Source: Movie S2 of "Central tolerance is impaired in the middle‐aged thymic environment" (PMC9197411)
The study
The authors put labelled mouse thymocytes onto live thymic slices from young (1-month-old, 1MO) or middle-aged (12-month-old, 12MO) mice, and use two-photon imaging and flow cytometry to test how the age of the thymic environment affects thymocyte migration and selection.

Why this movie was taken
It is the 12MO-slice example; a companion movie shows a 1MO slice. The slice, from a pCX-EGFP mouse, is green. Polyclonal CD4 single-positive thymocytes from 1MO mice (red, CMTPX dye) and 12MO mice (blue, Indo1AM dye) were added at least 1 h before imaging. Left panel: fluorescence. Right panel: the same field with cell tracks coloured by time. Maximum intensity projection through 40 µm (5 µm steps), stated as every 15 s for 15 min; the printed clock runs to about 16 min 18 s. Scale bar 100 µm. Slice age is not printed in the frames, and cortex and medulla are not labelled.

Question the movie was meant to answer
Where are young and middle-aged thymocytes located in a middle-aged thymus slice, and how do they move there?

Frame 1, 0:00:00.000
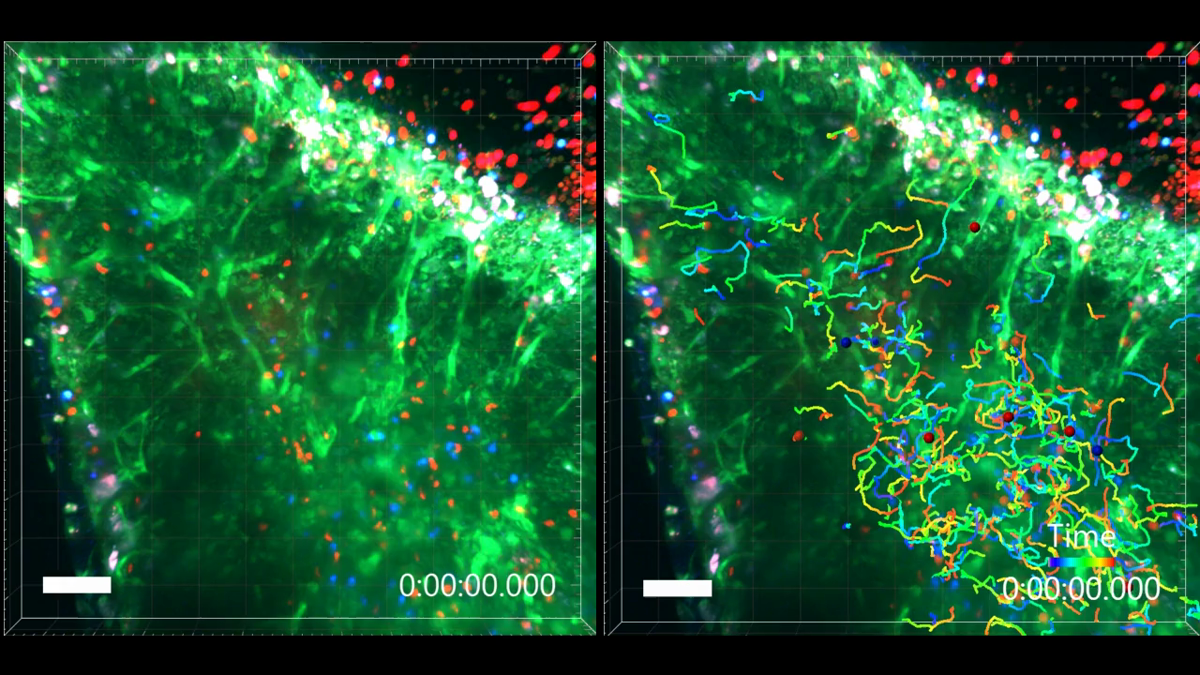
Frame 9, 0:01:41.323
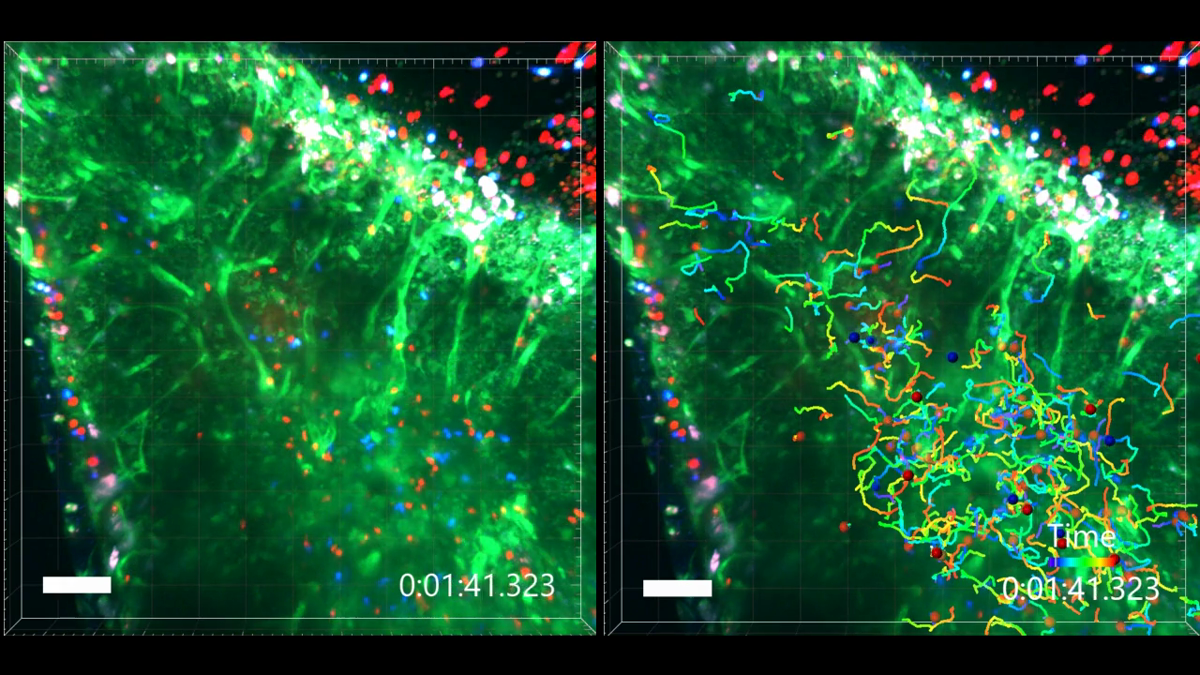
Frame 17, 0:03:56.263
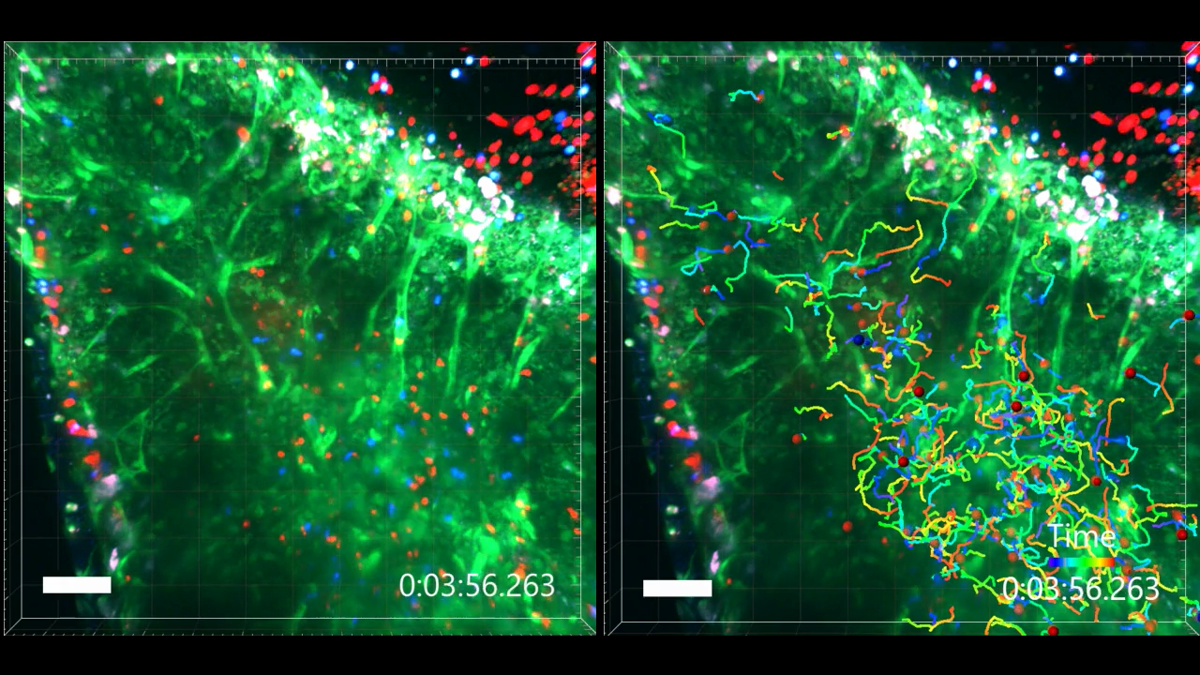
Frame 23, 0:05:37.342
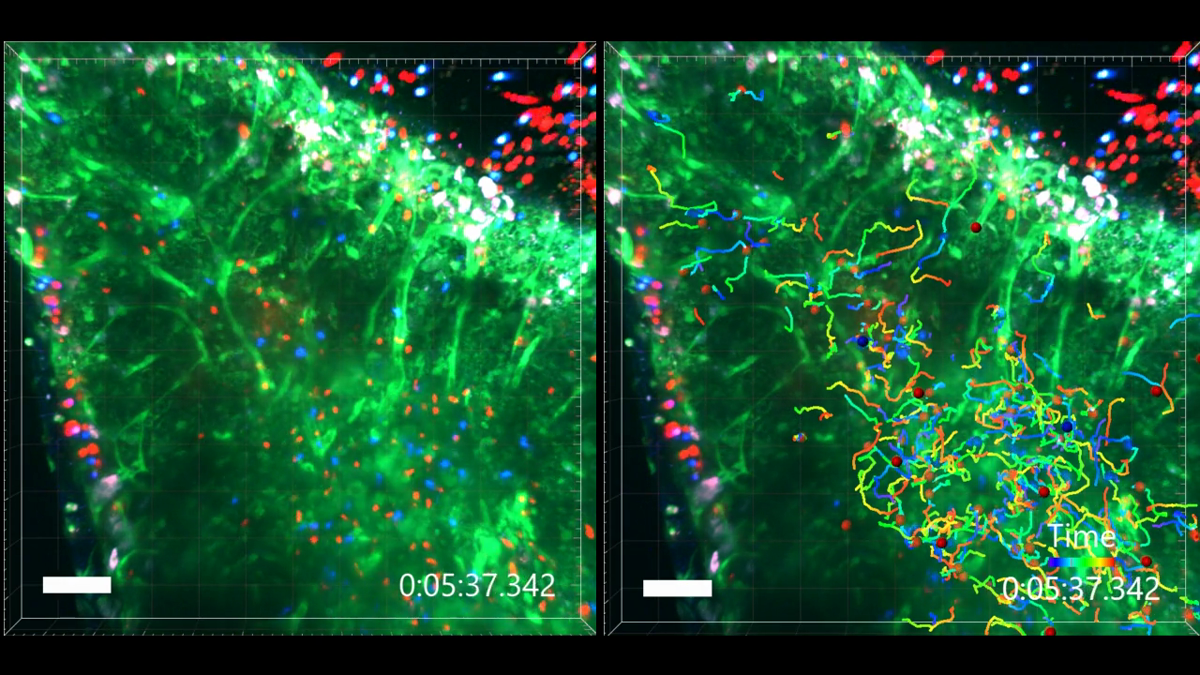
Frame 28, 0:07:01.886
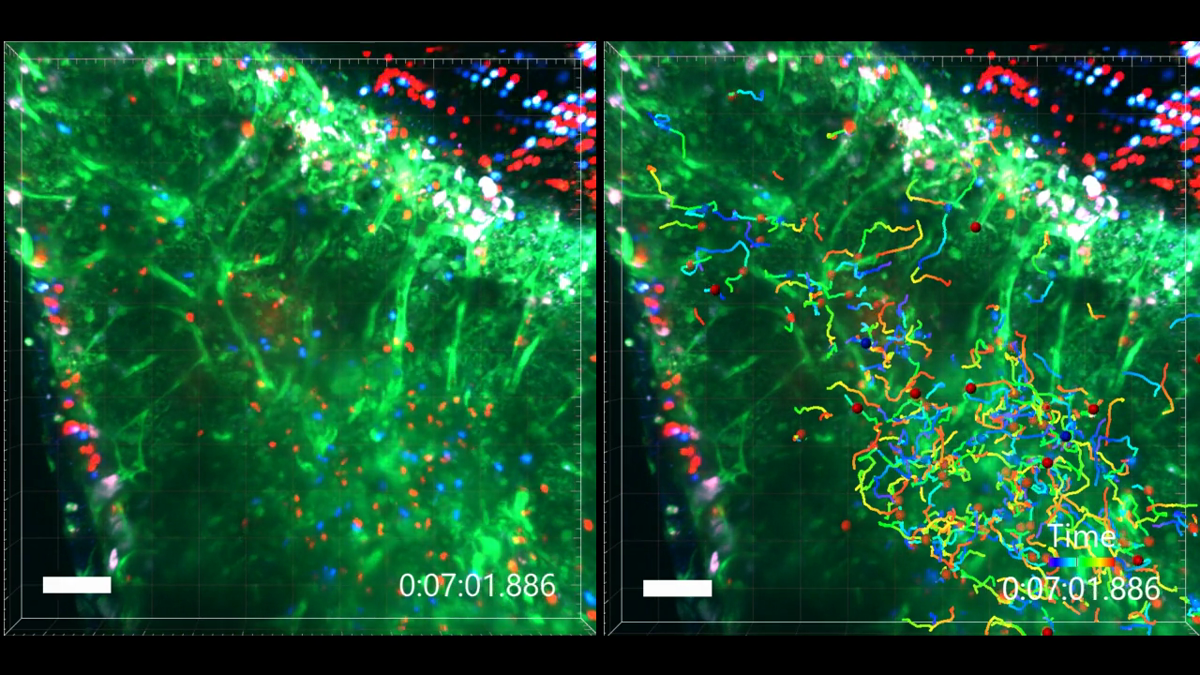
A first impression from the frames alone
A diffuse CMTPX-channel haze stays fixed in tissue where a satellite cluster of thymocytes circulates. Frames show a broad, cloudy glow in the CMTPX channel, much larger than one thymocyte. It stays in place all movie while labelled cells, many of them Indo1AM-labelled, make short, winding tracks in and around it. The notes do not explain it. Known: autofluorescent, debris-laden macrophages accumulate in ageing thymus, and CMTPX from dying cells can be taken up by phagocytes. Inference: it could be a macrophage-rich or cystic/epithelial body, a small medullary islet, a site of thymocyte clearance, or labelled cells lying below focus. If cells are held there, it could be an age-related niche.

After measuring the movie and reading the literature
A fixed red glow beside the thymus medulla
One spot in one middle-aged mouse thymus slice gives off a smooth, unmoving red glow, and a small group of labelled T-cell precursors crawls beside it; the glow is real in the recording, but its source cannot be identified and blur from something bright out of focus is the likeliest guess.

What decides the source of this glow is missing: single focal planes, an image before cells were added, spectra and a macrophage stain. So the patch is confirmed and its cause is not.

In one middle-aged slice, a cloudy red patch lies beside a branched EGFP strand, just above the main cell-rich zone. It has a core about 55 µm wide and a skirt fading over some 150 µm, with no green or blue counterpart. It holds its place and brightness: variation is 3.8%, against 13-19% in four of four red-hazy patches of the young medulla where live cells pass, and its pattern persists better (0.88-0.94 against 0.32-0.59). Wandering labelled cells below focus and EGFP bleed-through are thus unlikely.

A smooth skirt beside sharp cells suggests, but does not show, blur from a bright source out of focus (50%). One measurement went against it: 25 of 25 bright static red objects in the movie lose their red faster with distance than the glow does at 40 px, so simple scatter is not enough, and no known defocused source was there for comparison. The applied red and blue cells were pooled in equal numbers, so a clump of dead applied cells should also be blue, and it is not. Pigment- or dye-bearing phagocytes therefore stay a serious rival (32%), helped by faint lobes and granules but with no cell shapes resolved.

Thymocytes do gather nearby. Twenty-eight mobile tracks touch the zone, and 12 of them cross its edge. Density lies between cortex and medulla. Along a line out of the medulla it dips and then peaks again about 30 µm short of the glow's centre, with blue cells making 60% of that peak. So the satellite cluster is real, though off-centre. Evidence that cells are held is weak: blue cells are slower on seven tracks (p=0.05), red on twelve (p=0.07), and paths are as straight as in medulla. An ordinary medullary tip is likeliest (60%). Figure 1b's hand-drawn outline ends just below, and Figure S1b shows narrow medullary extensions in other middle-aged tissue.

The nearest paper opened, on age-associated epithelial clusters at the medulla edge, describes areas devoid of thymocytes, a poor match. The source paper pictures the patch in Figure 1b but does not discuss it. The one other movie, a young slice, lacks it, which cannot show an effect of age. Low interest: one unidentified patch, most likely optical.

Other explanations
(1) Phagocytes or stroma in the stack holding CMTPX or native pigment: 32%. FOR: fixed, lobes, one static spot bright in red and green (159/159/100), and a skirt unlike in-focus scatter. AGAINST: no cell-shaped bodies; no green or blue excess, though EGFP and projection could hide a weak one; untested by stain.
(2) Cystic or epithelial body, or age-associated epithelial cluster: 9%. FOR: position by the medulla. AGAINST: labelled cells project over and around it; published clusters are devoid of thymocytes.
(3) Live CMTPX cells below focus: 5%. AGAINST: CV 3.8% against 13-19%; correlation 0.88-0.94 against 0.32-0.59. Immobile labelled cells fall under the best guess instead.
(4) EGFP bleed-through or other: 4%. AGAINST: green is no higher at the core.
(5) A niche that holds cells (independent of source): 10%. FOR: slower, more sharply turning blue cells, second density peak. AGAINST: 7 blue and 12 red tracks, p=0.05 and 0.07 uncorrected, straightness unchanged, peak off-centre from the glow.

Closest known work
Nearest opened: PMC11362016 (passages): age-associated epithelial clusters at the medulla edge, and the medulla breaking into isolated islets on involution. Same: age-linked, peri-medullary. Differs: clusters devoid of thymocytes; passages read describe no red glow. What is left as new is only one unidentified red patch with a small adjoining cell cluster, in one slice.
PMC9197411 (source): same field shown, patch unremarked.
PMC9754631 (opened, passages): Cx3cr1+ macrophages accumulate with age and predominate in old thymus; no such glow in passages read.
PMC3660248 (opened, passages): engulfment of dying thymocytes in slices; single-cell events after peptide.
PMC6525199 (opened, passages): same lab's CMTPX/Indo1AM slice method; nothing on haze in passages returned.
PMC10624656 (abstract opening only): lipofuscin-like autofluorescence in microglia, another organ.

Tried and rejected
Duplicate frames: only the opening hold, frames 1-3. Drift: the 30-level centroid moved 319 to 328 in y, probably from passing cells, and window correlation fell slowly to 0.88, so 'fixed' means to within about 10 px. Bleaching of cells cannot be tested: peak red near saturation (243 to 245). My first statement that blue enrichment was unremarkable (0.40 against 0.33 by zone) is narrowed: locally, below the core, blue is 60%. Red occupancy fell and blue rose between movie halves (red 5.2 to 3.4, blue 2.3 to 3.6 cells per frame), which warns how few cells set these numbers. Searches for pigmented or autofluorescent macrophages, cysts and foamy cells in aged mouse thymus returned no matching report. Medulla outline is a hand transfer from Fig 1b, good to perhaps 10-15 px; matched discs overlap and are not independent.

